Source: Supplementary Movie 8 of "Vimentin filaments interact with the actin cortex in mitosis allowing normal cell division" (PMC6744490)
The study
The authors express full-length vimentin, an intermediate filament protein, or versions shortened at the C-terminal tail in cultured human cells, and examine how the protein is arranged in interphase and mitosis and how the cells divide.

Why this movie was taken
It belongs to a series testing tail truncations of different lengths. SW13 human adrenal carcinoma cells (clone SW13/cl.2 in the text, which has no cytoplasmic intermediate filaments of its own) were transfected to express vimentin(1-423), which lacks the last 43 of 466 residues and mimics a reported HIV-protease cleavage product. A bicistronic plasmid makes untagged vimentin(1-423) and, separately, a red fluorescent protein (not shown here); GFP-vimentin(1-423) was co-transfected to make the vimentin visible. Single panel: green is GFP-vimentin(1-423), grey is the transmitted-light (DIC) image. Live wide-view time-lapse at 37 °C, one image about every 15 min; the printed clock (h:min:s) runs from 0 to 4 h 30 min. No scale bar.

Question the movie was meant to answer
How does a cell expressing this truncated vimentin behave around mitosis, and where is the vimentin over that time?

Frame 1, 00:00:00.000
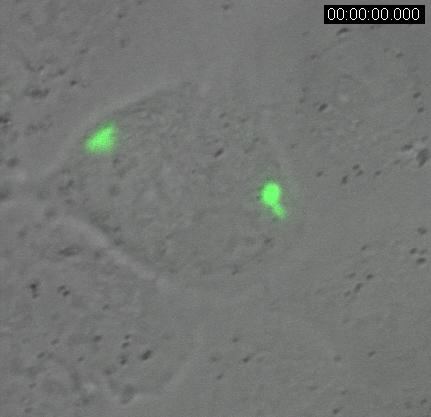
Vimentin is an intermediate filament protein whose rod domains pair and pack into filaments, normally forming a cage around the nucleus and a network through the cytoplasm. SW13/cl.2 cells have no such network of their own, so the GFP-vimentin(1-423) seen here must behave according to the introduced protein, without an endogenous scaffold to join. In other cells, mitotic kinases phosphorylate vimentin, mostly in its head domain, and the network is reorganised: in some cell types it disassembles, in others filaments persist and move to the cell cortex beneath the membrane. The tail contributes to how filaments space and bundle, and this construct lacks its last 43 residues. The movie asks where that protein goes as a cell enters and leaves mitosis, and whether division succeeds.

At the start the central cell is probably in interphase, or not yet far into mitosis: it is broad, flat and spread among its neighbours, with no rounding and no clear condensed chromosomes. It holds its truncated vimentin in two compact accumulations near opposite ends, one wedge-shaped beside the cell margin, the other a dense body with a short tail. No filament network is resolved between them, which suggests bundling or aggregation, though faint filaments or soluble protein could go undetected beside such bright bodies.

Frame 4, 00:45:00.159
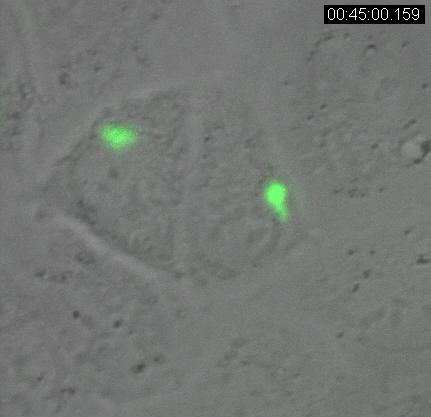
The truncated vimentin stays packed in its two compact accumulations, and no cell rounds up for mitosis in these 45 minutes. A pale seam has gradually become clearer across the middle of the flat region, leaving one accumulation on each side. This is most simply read as a border between two closely apposed cells, so my earlier reading of one central cell with two deposits may be wrong. They could be sisters from a division before the movie began, but no division is seen here. A surface fold, or a furrow forming in an unusually flat cell, is less likely but not excluded, and focus affects how visible the seam is.

The wedge-shaped accumulation shifts slightly inward from the margin and turns, with hardly any change in size or total signal, while the denser one keeps its head and tail. A body that is carried and turned but keeps its content is probably a cohesive bundle or aggregate tugged by microtubule motors or actin flow, rather than one that is disassembling. No network extends from either.

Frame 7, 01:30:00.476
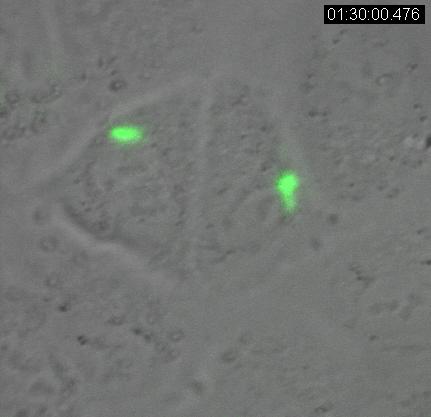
The two cells stay flat and in apparent interphase, each keeping its truncated vimentin in a single cohesive body, and neither rounds up. The seam between them persists for the whole 45 minutes with no further pinching at its ends. In other cultured cells a cytokinetic furrow usually closes in well under that time, so this strengthens the reading of a border between neighbours or earlier-formed sisters, though a stalled furrow is not ruled out.

The wedge-shaped accumulation narrows into a compact rod by 1 h 15 min and holds that form, with its total signal nearly unchanged, so its vimentin is probably being packed tighter or the body is turning; a focus change could contribute. The other body keeps its dense head while its tail swings in line with the cell's outer side, as a cohesive bundle would if tugged. A very faint wisp lies beyond its head, visible by 1 h, so some vimentin may sit outside the dense bodies, but no network is resolved.

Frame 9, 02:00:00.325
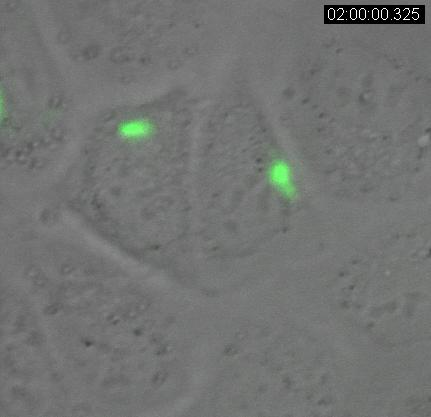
The two vimentin bodies move a little toward each other inside cells that stay flat and in interphase. They lie about a tenth closer at 2 h than at 1 h 30 min, yet the outer margins of the pair do not draw in. The rod-bearing cell only changes its outline, with its outer side becoming blunter. The bodies are therefore being carried within the cytoplasm, probably by microtubule motors or actin flow, rather than brought together by contraction of the cells, and there is no sign of mitotic rounding.

Each cell seems to hold a rounded, smooth-edged nucleus containing nucleolus-like spots, faint in DIC, which argues against condensed chromosomes. The seam still runs between them without tightening. Two nuclei would fit neighbours or sisters, or one binucleate cell if the seam is only a fold.

The truncated vimentin stays packed: the rod keeps its form, while the other body's tail pivots as a unit toward the cell margin. The faint wisp beyond its head persists without growing into a network. Bodies that move but barely exchange visible material are probably stable bundles or aggregates.

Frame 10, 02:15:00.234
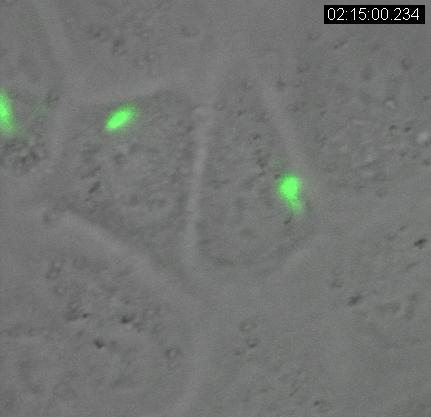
The two vimentin bodies move back outward, reversing their approach at 2 h, while both cells stay flat with no rounding or chromosome condensation visible. The bodies now lie about a fifth farther apart. The rod-bearing cell's outer side bulges outward a little, but the partner's outer margin barely moves, so shape change alone does not explain both shifts, and transport of each body within its cell is likely. The pale seam has sharpened into a continuous band reaching almost to their lower margin, with a curved edge now outlining the lower side of the cell holding the tailed body. This favours two cells easing apart along a shared border, probably as actomyosin tension shifts, over a surface fold. Part of the sharpening may be focus, and a late or stalled cleft is not excluded.

The rod of truncated vimentin tilts and shifts toward its cell's outer margin without breaking up, and the tailed body moves outward as a unit, leaving only its faint wisp nearby. A neighbouring cell at the field edge carries a similar compact body, with a faint strand beside it, so this packing is not unique to the pair.

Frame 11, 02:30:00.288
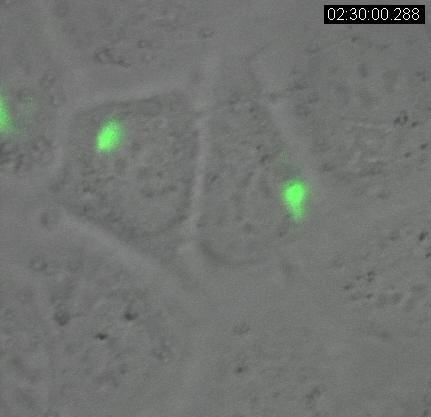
The cells keep their vimentin(1-423) packed while the two bodies move independently, and neither cell enters mitosis visibly. The rod-bearing cell carries its body inward from its upper margin, by a little over half the body's length, and the rod turns steeper and looks broader, with its length and total signal nearly unchanged. Tilting or loosening could explain the new shape, but the blurred edge and altered DIC detail suggest focus contributes. The tailed body moves much less, only slightly outward, with its tail drawn into a shorter taper. Such unequal movement fits local pulling within each cell, probably by microtubule motors or actin flow, better than the pair simply easing apart.

Both cells remain flat, and the seam between them persists without tightening. Curved outlines are clearer in both, perhaps cell or nuclear margins coming into focus; they are not evidence of rounding. The faint wisp near the tailed body persists, and the neighbour's faint strand now looks like a diffuse spot, but no network emerges.

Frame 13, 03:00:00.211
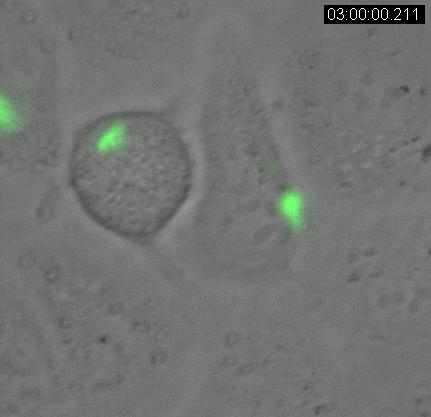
The rod-bearing cell now rounds up, most likely entering mitosis, while its partner stays flat. Its lower margins thicken and straighten by 2 h 45 min, and in the next 15 minutes it contracts into a near-sphere with a dark, smooth rim and one small point still drawn out below. In other cells, Cdk1 activity loosens adhesions while RhoA-driven cortical actomyosin and internal pressure round the cell. Its interior is now evenly granular with no nuclear outline, which fits prometaphase, though chromosomes are not resolved. Detachment or early death could also round a cell, but there is no blebbing.

Its truncated vimentin remains one compact, off-centre body near the cortex, turned and more sharply defined, and keeps about nine-tenths of its interphase signal. It does not spread into a cortical shell, so it largely resists whatever mitotic remodelling is under way. A trace of diffuse signal in the cell is barely detectable; rounding makes the cell thicker, so this could be soluble protein that was already there rather than newly released.

Because only one side rounded, the seam was a border between two cells, not a furrow. The inward shift and curved outlines I discounted at 2 h 30 min may have been early retraction.

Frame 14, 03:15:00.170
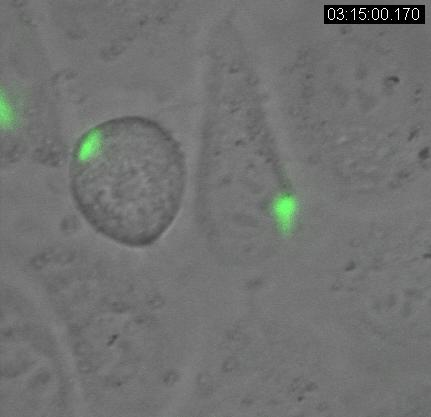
The rounded cell continues in what is probably prometaphase or metaphase, and it has now moved its truncated vimentin right up against the cortex. The body shifts outward by roughly half its length and turns to lie along the membrane as a narrower, still cohesive rod. Growth of a spindle in the cell centre could push such a bulky body to the periphery, or cortical actin flow could drag it there; rotation of the loosened cell could also contribute. This is displacement of one body, not vimentin spreading into a cortical layer, and no dispersed signal appears.

The cell has drawn in its remaining lower point and is now a smooth, slightly oval shape, so rounding is nearly complete. Its interior is coarser and mottled toward the centre and lower half, perhaps from organelles sorting around a spindle, but neither chromosomes nor a furrow can be seen. The flat partner shows a clearer tapered outline and keeps its tailed vimentin body intact.

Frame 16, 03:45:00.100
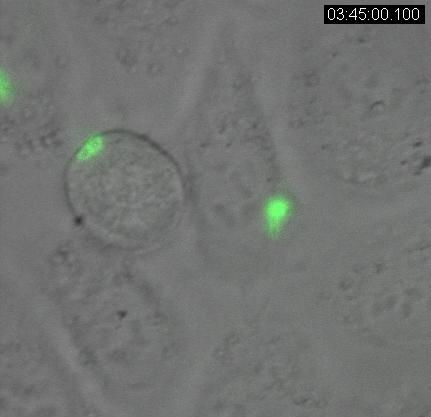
The rounded cell is still probably in prometaphase or metaphase, and its truncated vimentin now seems to be loosening. At 3 h 30 min the vimentin body is a bright, sharp rod lying along the cortex. By 3 h 45 min it is dimmer and speckled inside, having lost about a fifth of its total signal in 15 minutes, while a faint haze of GFP-vimentin(1-423), detectable at 3 h 30 min, becomes clearer through the cell. The flat partner's body keeps its signal, so bleaching is unlikely. Mitotic kinases probably phosphorylate the vimentin and release some soluble subunits. Part of the haze could simply be soluble protein seen through a thicker, rounder cell, and a focus change could contribute to the dimming. The body therefore appears to resist mitotic remodelling less than I suggested at 3 h, though most of it stays together.

The cell becomes more nearly spherical, consistent with sustained cortical tension, and its interior turns finer-grained. No metaphase plate, anaphase or furrow can be seen. About 45 minutes of rounding is not by itself evidence of arrest, since prometaphase and metaphase often last that long in other cultured cells.

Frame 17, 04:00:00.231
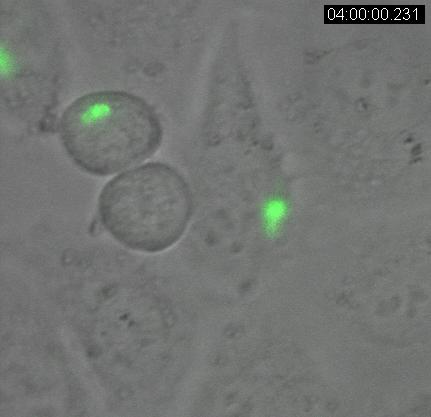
The rounded cell divides, passing anaphase and furrow ingression within this 15-minute gap and leaving two round daughters of roughly equal size pressed together at a narrow contact. This confirms that it was in mitosis, with about an hour from rounding to division. Anaphase spindle signals probably activated RhoA at the equator, driving an actomyosin ring to close the furrow. Whether a midbody bridge remains, and whether each daughter has a full chromosome set, cannot be seen.

The truncated vimentin goes as one body to a single daughter, with none comparable in its sister. Its off-centre position probably put it wholly on one side of the cleavage plane, so it neither was split nor visibly blocked the furrow. In other human cells an aggresome held beside one spindle pole is likewise passed to one daughter without stopping division (PMC1750924). The body now sits a little inside the cortex, brighter and more solid than at 3 h 45 min, so part of that dimming was reversible or due to focus. Its total signal is still about a fifth below interphase, so some loss from the body remains likely. A faint haze lies in both daughters, stronger in the one with the body, perhaps a small shared soluble pool.

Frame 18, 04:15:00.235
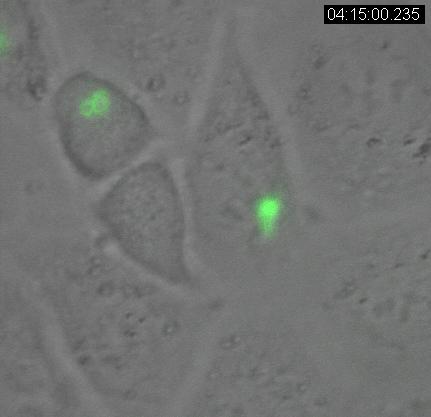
The two daughters leave mitosis and begin to respread, which supports a completed division. Both lose their round outlines within 15 minutes: the sister without a vimentin body draws out into a roughly triangular shape with a long point away from the contact, while the vimentin-bearing daughter becomes tapered and angular. In other cells, falling Cdk1 activity lets integrin adhesions rebuild and cortical tension relax. A pale border separates them, though a thin midbody bridge could persist unseen, and nuclear re-formation is not resolved.

The truncated vimentin remains in one daughter, but its body broadens into a dimmer, two-lobed cluster with darker centres, and its total signal falls to about two-thirds of the interphase level. The flat partner's body stays dense and bright, so general bleaching is unlikely. Turning or spreading as the cell flattens would change the shape but should not lower the total, so the body has probably loosened and shed some vimentin. It resembles the speckled look at 3 h 45 min, so it may be a less solid aggregate than its brightness at 4 h implied. The haze weakens as the daughters flatten and is no longer detectable in the sister. No network grows from the body, and its sister gains none.

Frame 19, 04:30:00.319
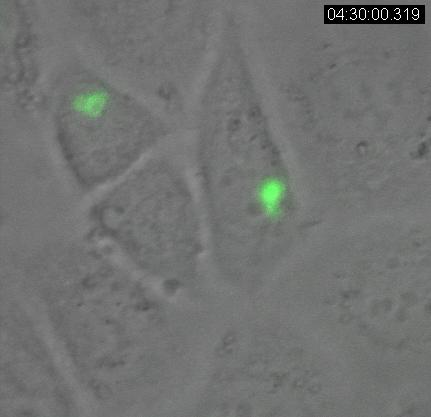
The two daughters continue to respread as they leave mitosis. Their thick, dark rims fade as they flatten, and the vimentin-bearing one spreads into a triangle. Its sister broadens, a faint rounded outline inside it may be its re-forming nucleus, and it shows small rounded structures along its outer margin, perhaps blebs or ruffles as the cortex relaxes and adhesions rebuild, though vesicles are possible. The pale border between them persists with no sign of the furrow regressing, so separation appears to be holding. Only 30 to 45 minutes have passed since cleavage, so a midbody bridge or later re-fusion can't be excluded.

The truncated vimentin remains in one daughter, and its two-lobed cluster closes into a more continuous wedge, recalling the body's shape at the start. It stays much dimmer than that earlier wedge, with more than a quarter of its interphase signal still missing, so the shape has recovered but the content has not. Turning or reversible deformation could close the gaps, while the lost vimentin is probably spread too thinly to see. Neither daughter forms a visible network. The cell therefore divides despite this aggregate, passing it to only one daughter. The undivided partner narrows beside the spreading sister and its body shifts slightly, but it doesn't round up.

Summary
Vimentin normally builds a filament network that many cells remodel in mitosis through phosphorylation. These SW13 cells have no such network of their own, and they hold GFP-vimentin(1-423) mainly in compact bodies, with no network resolved. Through 2 h 30 min, two flat neighbouring cells each keep one body that shifts, turns and changes shape with little change in total signal, probably under motor or actin forces. One cell rounds between 2 h 30 min and 3 h, most likely entering mitosis as cortical tension rises and adhesions loosen. By 3 h 15 min its body lies against the cortex, perhaps displaced by the spindle or dragged by cortical flow. At 3 h 45 min the body is dimmer and speckled and a faint haze fills the cell, but the body stays discrete. The cell divides by 4 h, about an hour after rounding, and only one daughter receives the body, which ends about a third dimmer in total than in interphase. Both daughters respread by 4 h 30 min with a border still between them. The partner stays flat, its bright body unchanged in signal.

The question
The movie answers the question partly. The mitotic cell rounds (2 h 30 min to 3 h), cleaves (between 3 h 45 min and 4 h) and respreads as two separate-looking daughters (4 h 15 min to 4 h 30 min). Most of its visible truncated vimentin stays in one body: off-centre at 3 h, cortical from 3 h 15 min to 3 h 45 min, and in one daughter from 4 h. So a large body does not prevent cleavage in this cell. The outcome is not general: in the series' other vimentin(1-423) movie (Movie 9), a cell stays round for about 10 h and then blebs apart without dividing. In the two full-length movies (1 and 2), vimentin gathers near the nucleus in interphase but opens out through the rounded cell in mitosis, and both daughters carry signal. That contrast fits a role for the missing tail residues in mitotic dispersal, but compaction in interphase is not unique to the truncation, expression levels are not matched, and these are few cells. Chromosomes are unlabelled, abscission and later re-fusion are not followed, and the untagged protein is invisible.

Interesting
1. The body passes to one daughter, while a faint haze at 4 h suggests a small soluble share reaches both. One-sided inheritance is clear here but could be chance. In other human cells, aggresomes tied to one centrosome go to one daughter without blocking division (PMC1750924). Tracking many divisions with a centrosome marker, then daughter survival and cycle length, would test whether this body is inherited the same way and burdens its heir.

2. The body in the dividing cell loses signal at 3 h 45 min, recovers partly at 4 h, and is about a third down by 4 h 15 min to 4 h 30 min, while the partner's does not change. Partial mitotic release of subunits is my preferred reading, with moderate confidence. In the series' vimentin(1-411) movie (Movie 4), a peripheral body likewise dims and breaks up around division, then brightens and packs again within about half an hour in one daughter. Focus and the thicker rounded cell could account for part of this. Calibrated z-stacks, FRAP, and phospho-vimentin staining with and without mitotic kinase inhibitors would test it.

3. Each of the two cells gathers its visible vimentin into one main body, often toward a cell margin. This could be transport-driven collection, but a simple position beside the centrosome is not evident. I am moderately sure of the pattern and unsure of the cause; centrosome labelling, microtubule depolymerisation, dynein inhibition and electron microscopy would separate an aggresome-like deposit from bundled filaments.

